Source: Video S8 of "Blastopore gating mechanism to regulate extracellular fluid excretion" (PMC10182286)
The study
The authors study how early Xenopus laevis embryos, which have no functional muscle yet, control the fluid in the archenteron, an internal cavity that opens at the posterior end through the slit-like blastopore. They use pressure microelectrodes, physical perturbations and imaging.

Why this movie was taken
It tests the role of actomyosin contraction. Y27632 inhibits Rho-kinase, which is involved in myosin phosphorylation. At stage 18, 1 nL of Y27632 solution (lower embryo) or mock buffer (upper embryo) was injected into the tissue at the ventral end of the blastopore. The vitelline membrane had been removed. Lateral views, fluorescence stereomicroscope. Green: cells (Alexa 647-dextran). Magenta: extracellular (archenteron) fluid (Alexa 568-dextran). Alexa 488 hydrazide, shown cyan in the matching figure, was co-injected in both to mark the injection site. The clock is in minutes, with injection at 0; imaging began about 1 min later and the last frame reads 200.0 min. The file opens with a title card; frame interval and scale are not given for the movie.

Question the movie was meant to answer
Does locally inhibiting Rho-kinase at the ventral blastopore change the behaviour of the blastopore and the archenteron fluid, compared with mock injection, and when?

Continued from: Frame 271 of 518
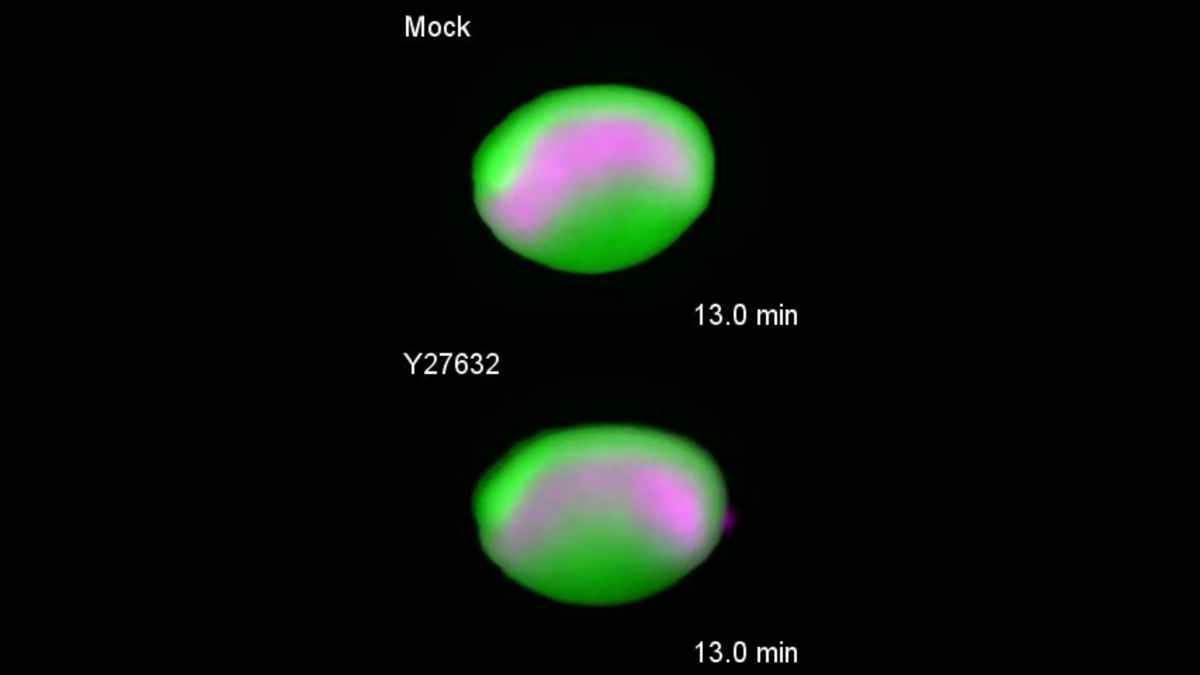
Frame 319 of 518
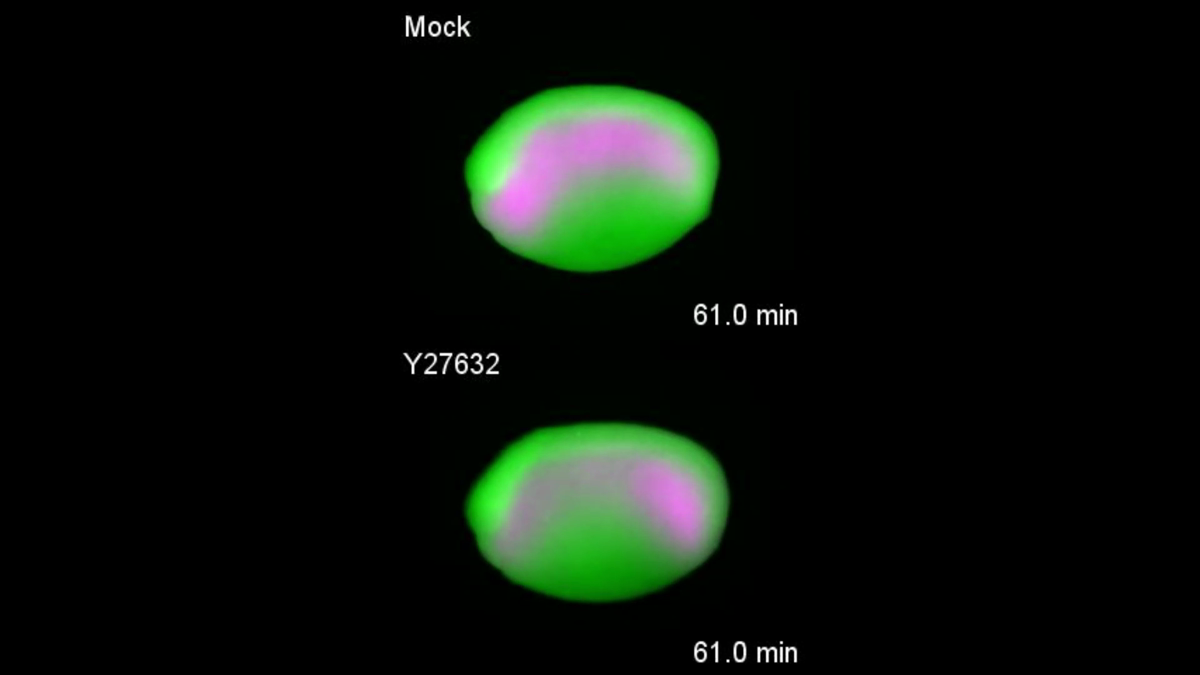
The treated embryo's leak stops: the bead of labelled fluid is shrinking by 21 min, only a trace at 29 min and gone by about 40 min, and none replaces it through 61 min. Internal signal tells the same story. The treated embryo's total fluid dextran falls by about 8% between 13 and 37 min, mainly in the anterior and middle cavity, then holds level to 61 min; the mock's stays flat throughout, so bleaching is not the cause. The early leak therefore probably drained a modest share of the cavity, leaving the posterior pool in place.

Outflow may have ended because the opening resealed, because the drug dispersed, or because local pressure dropped. Experimental ectodermal wounds in *Xenopus* embryos close by about 80% within 30 min (PMC3820245), so a healing needle wound fits this timing as well as a recovering blastopore does.

Both embryos lengthen by about 4%, probably continued axial elongation. The mock's anterior fluid brightens slightly while its total is unchanged, probably through redistribution or thinner overlying tissue.

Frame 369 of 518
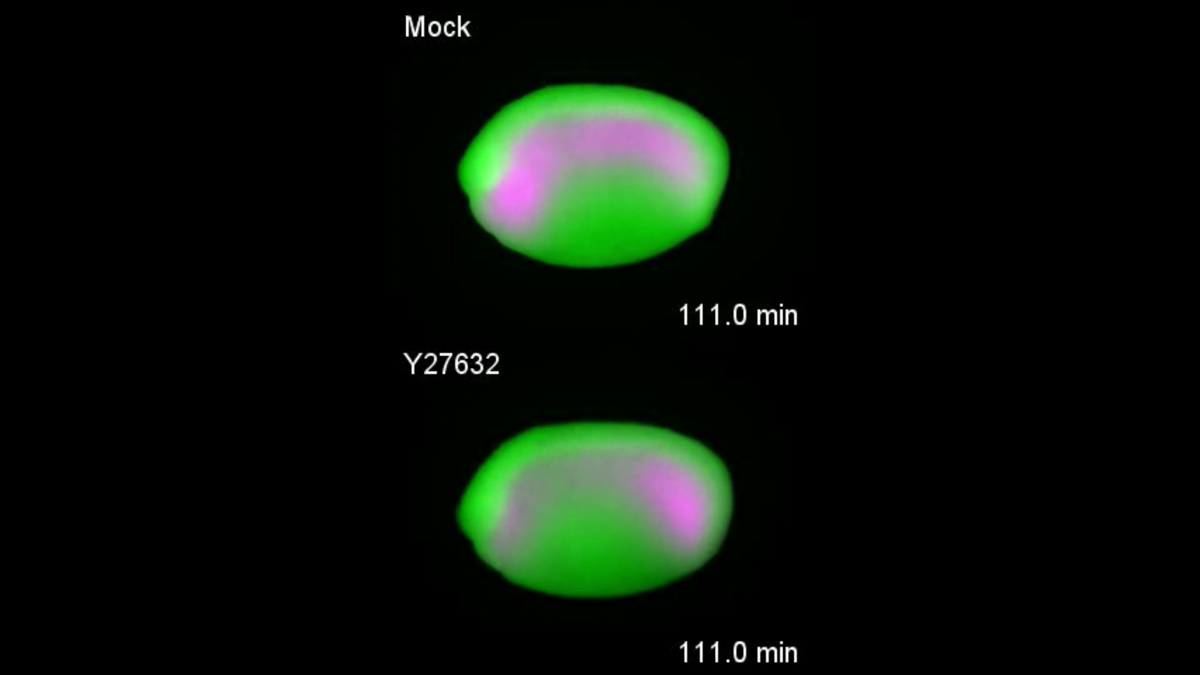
Both embryos keep their posterior ends closed to visible outflow from 61 to 111 min while they go on elongating. No new bead of labelled fluid appears beside the treated embryo, so its earlier leak has stayed stopped, although a very slow seep could disperse unseen.

Both bodies lengthen gradually, by roughly 5–7%, with little loss of height, and the head end protrudes more. Convergent extension of the notochord and somites probably drives this, as in other *Xenopus* neurulae. That process involves actomyosin contraction at shortening cell junctions (PMC8205493), so continued elongation in the treated animal suggests Rho-kinase inhibition is local, partial or fading.

Elongation probably also reshapes the archenteron. In the mock, the mid-dorsal fluid band dims by about 8% while the anterior pool stays bright; in the treated embryo, the middle dims by about 14% but the posterior pool persists. Flattening of the mid-trunk cavity, or thicker tissue over it, could explain this without fluid leaving. Because the middle fades in the mock as well, this thinning is probably part of normal elongation rather than a drug effect.

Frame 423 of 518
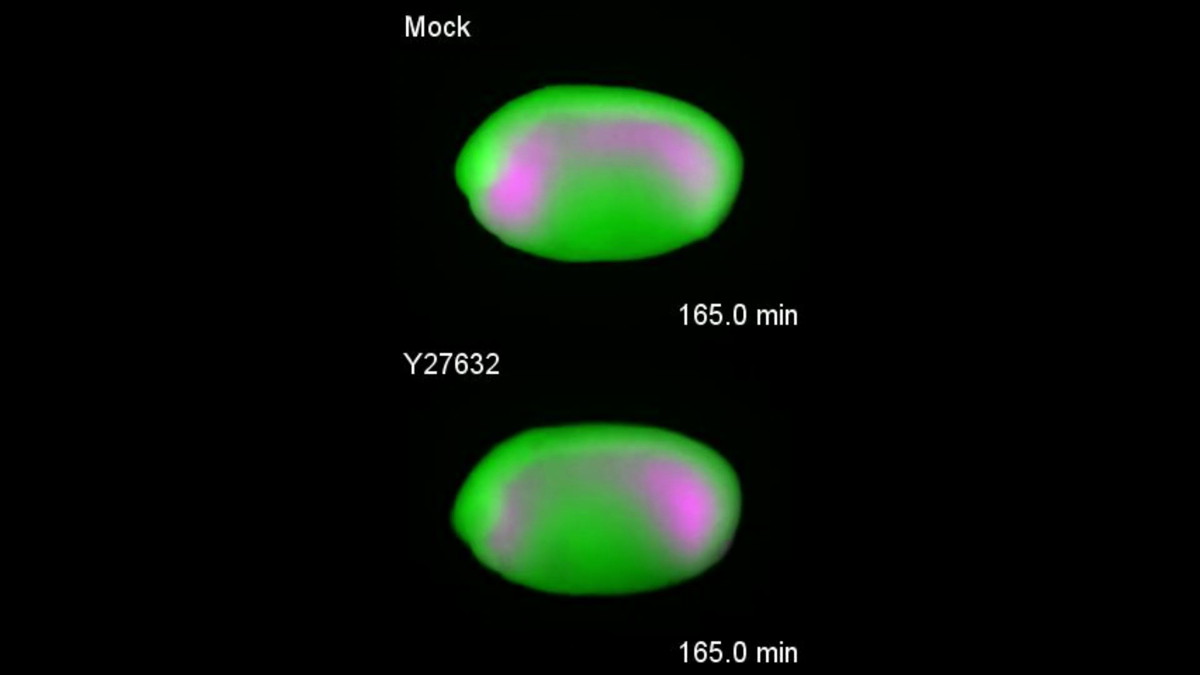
Both embryos keep elongating while retaining most of their archenteron fluid, but the treated one is beginning to seep. Fluid dextran builds up at its posterior-ventral edge from about 160 min and is a faint trace there at 165 min, while the mock's posterior edge stays clean. This could be the start of the normal release. It comes about two hours after the first leak had stopped, so the two probably should not be read as one continuous failure.

Each body lengthens by about another 5–6% and loses 2–4% in height, which suggests reshaping rather than emptying, although width is not visible. Continued convergent extension probably drives this, and its similar pace in both embryos again argues against widespread loss of contractility.

The mock's mid-dorsal fluid band narrows and dims by about 17%; the treated embryo's middle dims by a similar amount while its posterior pool brightens by about 7%. In an uninjected embryo of this study, fluid also shifts from the anterior to the posterior pool in the hour before release, so posterior pooling need not be a drug effect. Elongation might be expected to raise luminal pressure, but the study's recordings stay near 10 Pa from stage 18 through excretion, which points instead to a falling resistance at the opening.

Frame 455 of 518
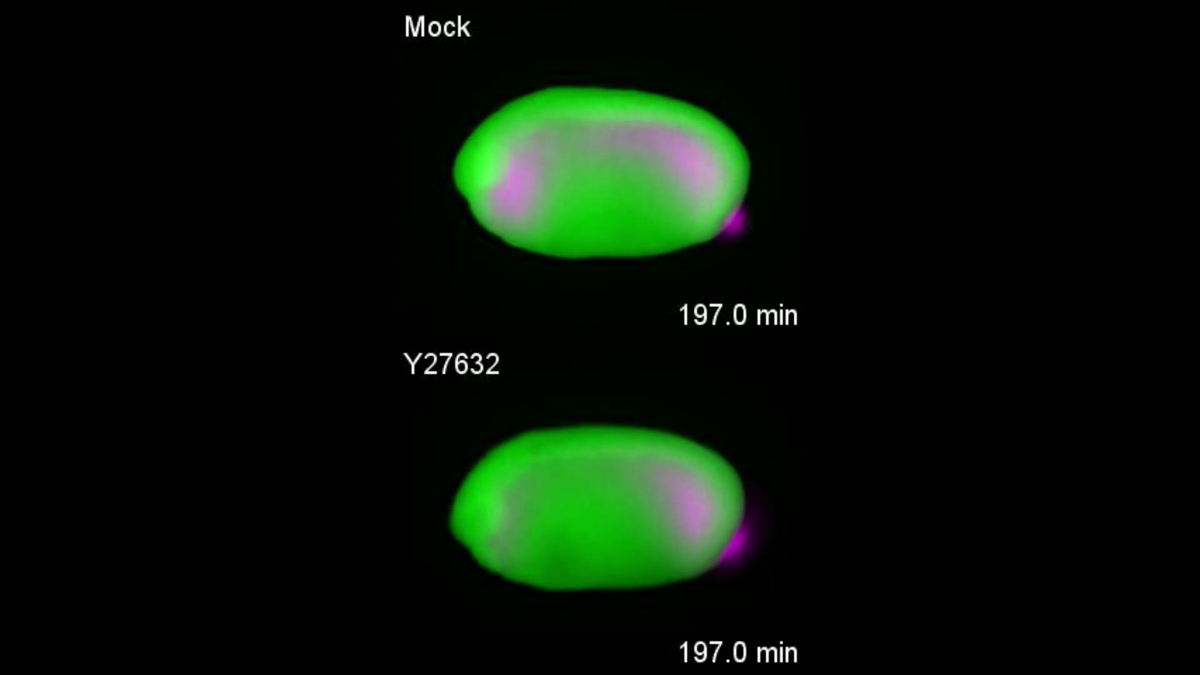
Both embryos now release archenteron fluid from the posterior-ventral end, the Y27632 one first. The trace at 165 min becomes a clear bead by 170 min, grows slowly through 186 min, then swells with a diffuse halo by 192–197 min. The treated embryo's internal signal falls by nearly 40% from 165 to 197 min, proportionally most in the anterior and middle cavity, so fluid drains along its whole length toward the opening. The mock gathers labelled fluid under the same posterior-ventral surface from about 183 min, and a bead breaks out at 189 min and enlarges quickly. Its anterior pool begins to dim and its posterior fluid to brighten a few minutes before that bead, suggesting that fluid moves back before it escapes.

Bodies lose about 3–4% in height but gain only 1–3% in length, consistent with some emptying, though width is unseen. Release from corresponding sites, probably the blastopores, suggests a normal event, which begins about 20 min earlier in the treated embryo. Residual weakening of ventral tension could let that slit yield sooner, as a slow trickle, whereas the mock holds longer and opens more abruptly. With one embryo each, natural variation or the treated embryo's earlier leak could also explain this lead.

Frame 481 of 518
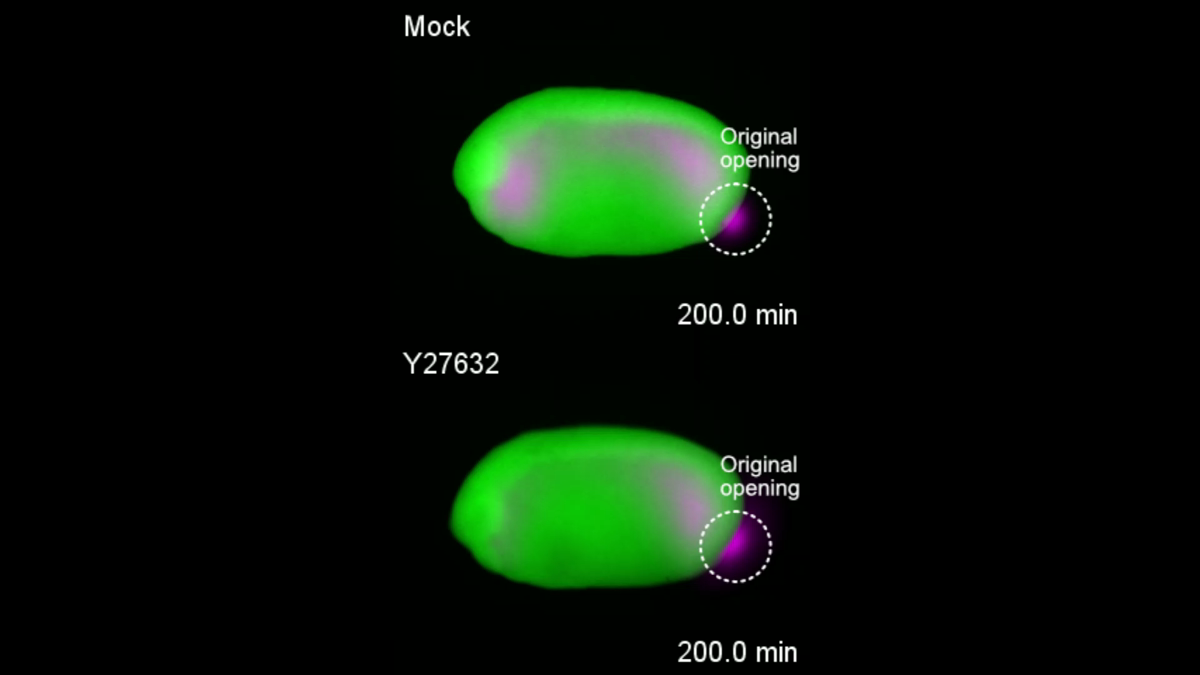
Both embryos are now expelling archenteron fluid from the posterior-ventral end. Between 197 and 200 min the plumes grow by roughly half while the internal fluid signal falls by about 18% in the treated embryo and 9% in the mock. The treated embryo's anterior and middle cavity lose about a quarter of their signal, its posterior pool only about an eighth, as expected if fluid from the front keeps feeding the exit. Loss inside paired with gain outside, within 3 min, indicates real outflow rather than bleaching. The body outlines barely change, so stored luminal pressure, probably with elastic recoil of the stretched wall, could drive the flow; no local squeeze is visible.

The authors mark both sites as the original opening, in contrast to the treated embryo's earlier artificial opening. The later site lies more ventrally on the body outline, but a foil-marked blastopore elsewhere in this study also moves ventrally before release, so position alone cannot show that the two exits differ. Taken with the labels, the title's early excretion probably means the leak at 6–40 min, and the present release is the ordinary one. On that reading, Rho-kinase inhibition transiently weakens the seal. A needle track remains possible, although the mock did not leak early.

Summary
The *Xenopus* neurula stores archenteron fluid behind a narrow posterior opening, so retention should depend on luminal pressure against the resistance of the surrounding tissue. At 1 min both embryos held labelled fluid as an arch over the ventral endoderm. The Y27632 embryo leaked a small bead posteriorly from about 5.5 min. The bead was shrinking by 21 min and gone by about 40 min. Over that time the treated embryo's internal fluid signal fell by about 12% and then levelled off, while the mock's stayed flat and it released none. Both embryos then elongated, by about 22% (mock) and 15% (treated) over the whole record, while losing 8–9% of their height. Convergent extension probably drove this. A faint trace at the treated embryo's posterior-ventral edge from about 160 min became a clear bead by 170 min; the mock's broke out at 189 min. By 200 min both were expelling fluid as internal signal fell along the whole cavity, at sites the authors mark as the original opening. The study's pressure recordings stay near 10 Pa from stage 18 through excretion, so a fall in the opening's resistance is the likelier trigger; neither pressure nor the slit is visible here.

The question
Partly. Local Y27632 was followed by fluid escape at about 6 min, roughly three hours before the mock's release (frame 211). The escape was small and transient (frames 271, 319). The later release began about 20 min earlier in the treated embryo (frames 423, 455), but both embryos were releasing by the end (frame 481). This fits Rho-kinase-dependent tension helping to keep the posterior end sealed. With one embryo per condition, natural variation could explain the later lead. The early "artificial opening" could be a relaxed blastopore or a needle track that softened tissue failed to close; its position dorsal to the injection patch slightly favours the former. The movie shows neither slit shape nor myosin activity.

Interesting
1. The early leak stopped with most fluid retained, and internal signal stopped falling at about the same time. The drug may have dispersed, or the tissue may have resealed. The stop is clear; the cause is uncertain. Sustained Y27632, with live imaging of myosin and a posterior view of the slit, would distinguish these.

2. Both embryos released fluid within about 20 min of each other despite the early leak in one. This could reflect a developmental fall in the opening's resistance, which prior fluid loss would not reset. Confidence is low with two embryos. Adding or withdrawing fluid at, say, 100 min while recording pressure would test whether fluid volume also matters.

3. The fluid signal separated regionally as the embryos elongated: by 111 min the mock's was strongest anteriorly, the treated embryo's posteriorly. The middle of the cavity may flatten, and an uninjected embryo of the study also shifts fluid posteriorly before release. The treated embryo began with a brighter posterior pool, and its early leak drained mainly the anterior and middle cavity. Confidence in the pattern is moderate, in a direct drug effect low. Optical sections of the cavity in many embryos would test it.

